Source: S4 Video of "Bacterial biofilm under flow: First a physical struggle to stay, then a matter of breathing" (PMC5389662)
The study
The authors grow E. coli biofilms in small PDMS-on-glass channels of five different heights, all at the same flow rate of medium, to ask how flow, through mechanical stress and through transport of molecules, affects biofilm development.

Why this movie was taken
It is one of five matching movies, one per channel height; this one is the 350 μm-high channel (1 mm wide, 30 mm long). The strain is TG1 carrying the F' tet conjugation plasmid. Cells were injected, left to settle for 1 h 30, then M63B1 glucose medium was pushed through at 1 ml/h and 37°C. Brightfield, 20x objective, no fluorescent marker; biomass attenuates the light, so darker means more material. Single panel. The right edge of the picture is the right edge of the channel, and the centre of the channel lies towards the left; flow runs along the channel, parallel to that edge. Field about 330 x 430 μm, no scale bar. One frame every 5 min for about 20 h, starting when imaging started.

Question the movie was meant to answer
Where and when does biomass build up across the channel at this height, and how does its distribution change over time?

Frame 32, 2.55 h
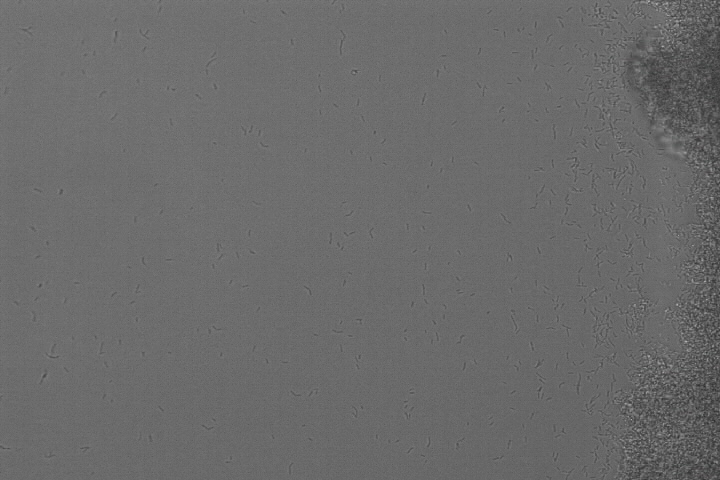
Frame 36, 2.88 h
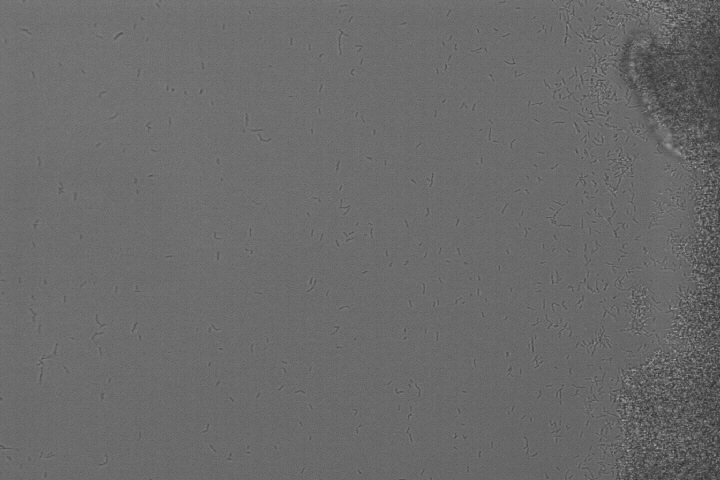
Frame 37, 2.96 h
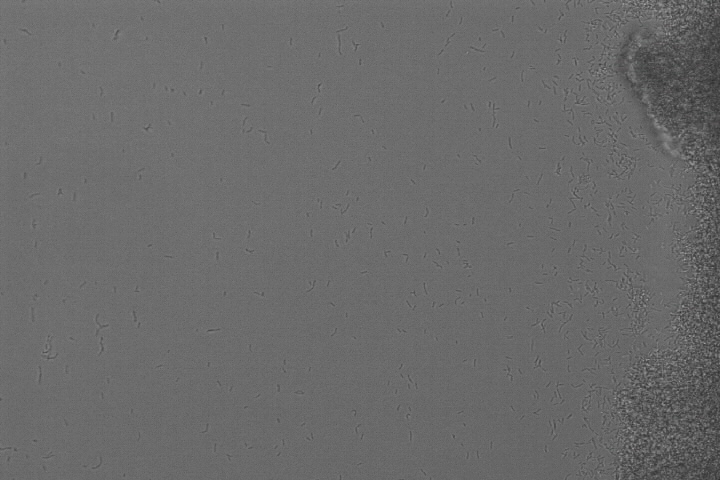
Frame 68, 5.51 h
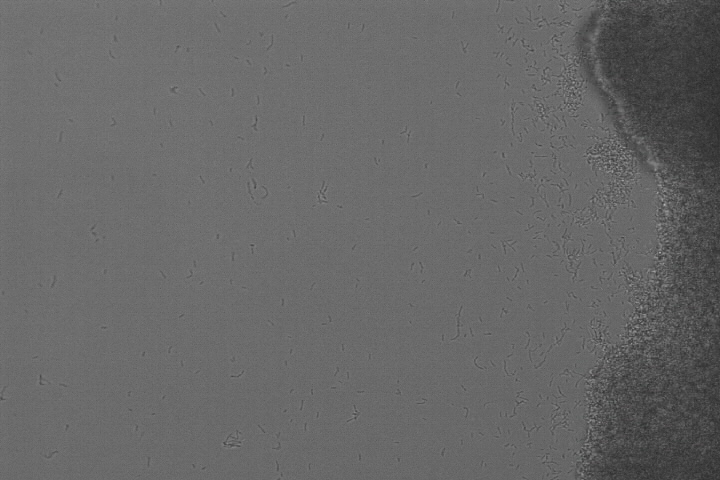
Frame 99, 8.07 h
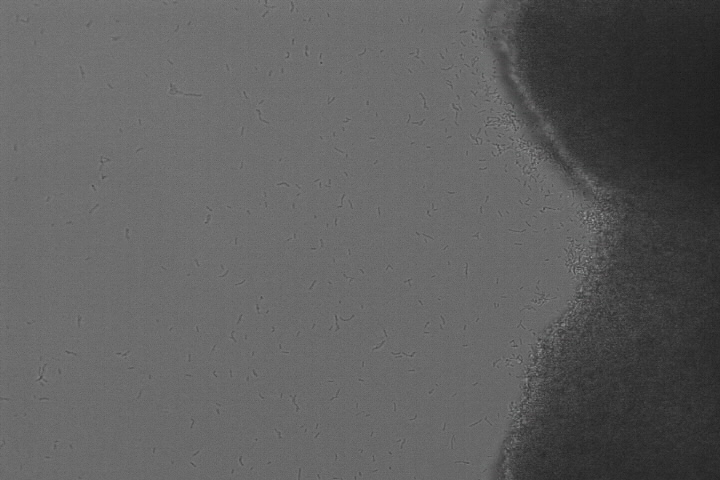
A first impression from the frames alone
An early detachment scar persists as a weak seam, and the 15.23 h failure happens along it. Frames: the wall floor bared at 2.30 h becomes the thin stretch between mass and lobe, then the notch. A slightly lighter band still runs from the notch into the otherwise opaque biofilm from about 10 h to the end. At 15.23 h the two bodies shift relative to each other at this boundary: lobe-side material fills most of the notch while the mass front retreats. Inference: the two bodies touched and expanded together without fully knitting, so a five-minute detachment set the failure plane 13 h later. The band might also be a fluid-filled passage that supplies the interior. The notes report the notch and the rearrangement but do not link them as mechanical memory.

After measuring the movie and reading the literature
Biofilm lobes jumped downstream; scar-failure link not shown
A bacterial biofilm on a channel wall shed and shifted material early on, and 13 hours later, in a single event, its two lobes moved downstream together with the pale line between them, so the early scar was not shown to be where the biofilm gave way.

The tests that would decide this finding are missing: many scars, a view in depth, and a flow record. There is one scar and one later event.

E. coli biofilm in this 350 um-high channel grows from the side wall. The first reader proposed that a patch torn off at 2.30 h left a weak seam along which the biofilm failed at 15.23 h.

Both events are real; they are the two largest one-frame changes of the wall strip. At frame 29 the wall lost biomass over some 150 rows while a dense mass appeared above, with the lower lobe in place. Fig 2D of the source paper seems to plot both as unlabelled steps about 13 h apart; its other figures and tables for this channel that I opened do not show them. A notch and a faint pale band do lie between the bodies, and the notch stays inside the bared stretch. That stretch covers 41% of the picture height, however, a gap at its upstream end existed before the loss, and the deep minimum wanders.

The causal half is not supported. In 4 of 4 columns where both sides can be compared, mass and lobe moved the same way at 15.23 h, by 23-58 and 62-80 pixels; undisturbed frame pairs moved the mass side by less than ten. Flow runs up the picture, so this is downstream. The pale band moved as well and kept its contrast. The junction was squeezed, not opened.

Some results go against a simple joint slide. The lobe moved 22-40 pixels further than the mass, the mass front alone drew back markedly, several fits are poor, the deep lobe could not be measured, and the rise in mean absorbance allows for incoming material. A minor slip on the junction therefore remains possible. A stage move is unlikely but not excluded.

Of four other movies, none shows scar then failure. The 250 um channel has pale junctions of similar depth without such a scar, and at frame 117 its edge biofilm also seems to shift downstream, though less clearly. Pale gaps between colonies are seen by eye in the other three.

What gave way, and why, is untested; loss of hold on glass or PDMS, a flow transient or a passing clump are inferences. The nearest paper I opened models biofilm creeping downstream in shear flow, without junctions or sudden steps. What remains is one event, in one movie, where two lobes and their junction moved in one step.

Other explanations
1. Scar as mechanical memory, failure on the seam (about 10%). For: notch inside the scar; lobe moved further than mass; mass front retreated. Against: main motion common to both sides, seam closed rather than opened and persisted, 1 scar and 1 event, scar covers 41% of the height, a gap at its upstream end existed in frame 28, junctions without such scars in S5.
2. Incoming clump from upstream filling the notch (about 12%, could also add to the main explanation). For: rise in mean absorbance, new granular in-focus material, floor cells replaced. Against: lobe profile at x 440-520 matches a shifted copy of itself (residual 0.06-0.11).
3. Stage jump at 186 (about 5%). Against: one rigid shift cannot give -23 to -58 for the mass and -62 to -80 for the lobe; no floor-cell match at any shift. Not excluded, since the floor may have been flushed as well.
4. Pale band as stray light from the notch: may contribute near the tip; against it as whole cause, the band moved 35-70 px while the notch apex moved 104 px, and pale gaps occur in S2-S3 away from open fluid.
5. Fluid-filled passage: cannot tell.

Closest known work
PMC5389662 (source; passages, figures and two tables opened): same data, both steps plotted, not discussed in the passages found. PMC8352988 (opened in passages): model in which viscoelastic biofilm in shear flow creeps downstream; same direction of motion, but a single smooth body, gradual, and the authors leave detachment and heterogeneous structure to future work; no junction, no one-step shift. PMC9307998 (opened in passages): E. coli in a millifluidic channel; the passages returned concern imaging and single-cell dynamics, nothing on slips or seams. Abstract openings only: PMC9544383 (model of deformation and detachment), PMC12844980 (growth, exodus, regrowth phases). What is left as new is small: one event in which two lobes and their junction shift downstream in one step.

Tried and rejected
Tracking one continuous seam minimum: it wandered by about 100 px in frames 60-100. Whole-image shift search for a stage move: no peak above noise. First shift search allowed mostly upward shifts only; repeated with a symmetric range, same sign. Lobe motion beyond x 560: profiles too flat. S5 slip of about 40 px in my first report: narrowed to roughly 25-37 px with poor fits and some outliers. Step outliers late in S1 and S3 come from nearly black frames, not used. Frame 115 low correlation: looks like a small wobble. Ten literature searches, several mostly off topic.

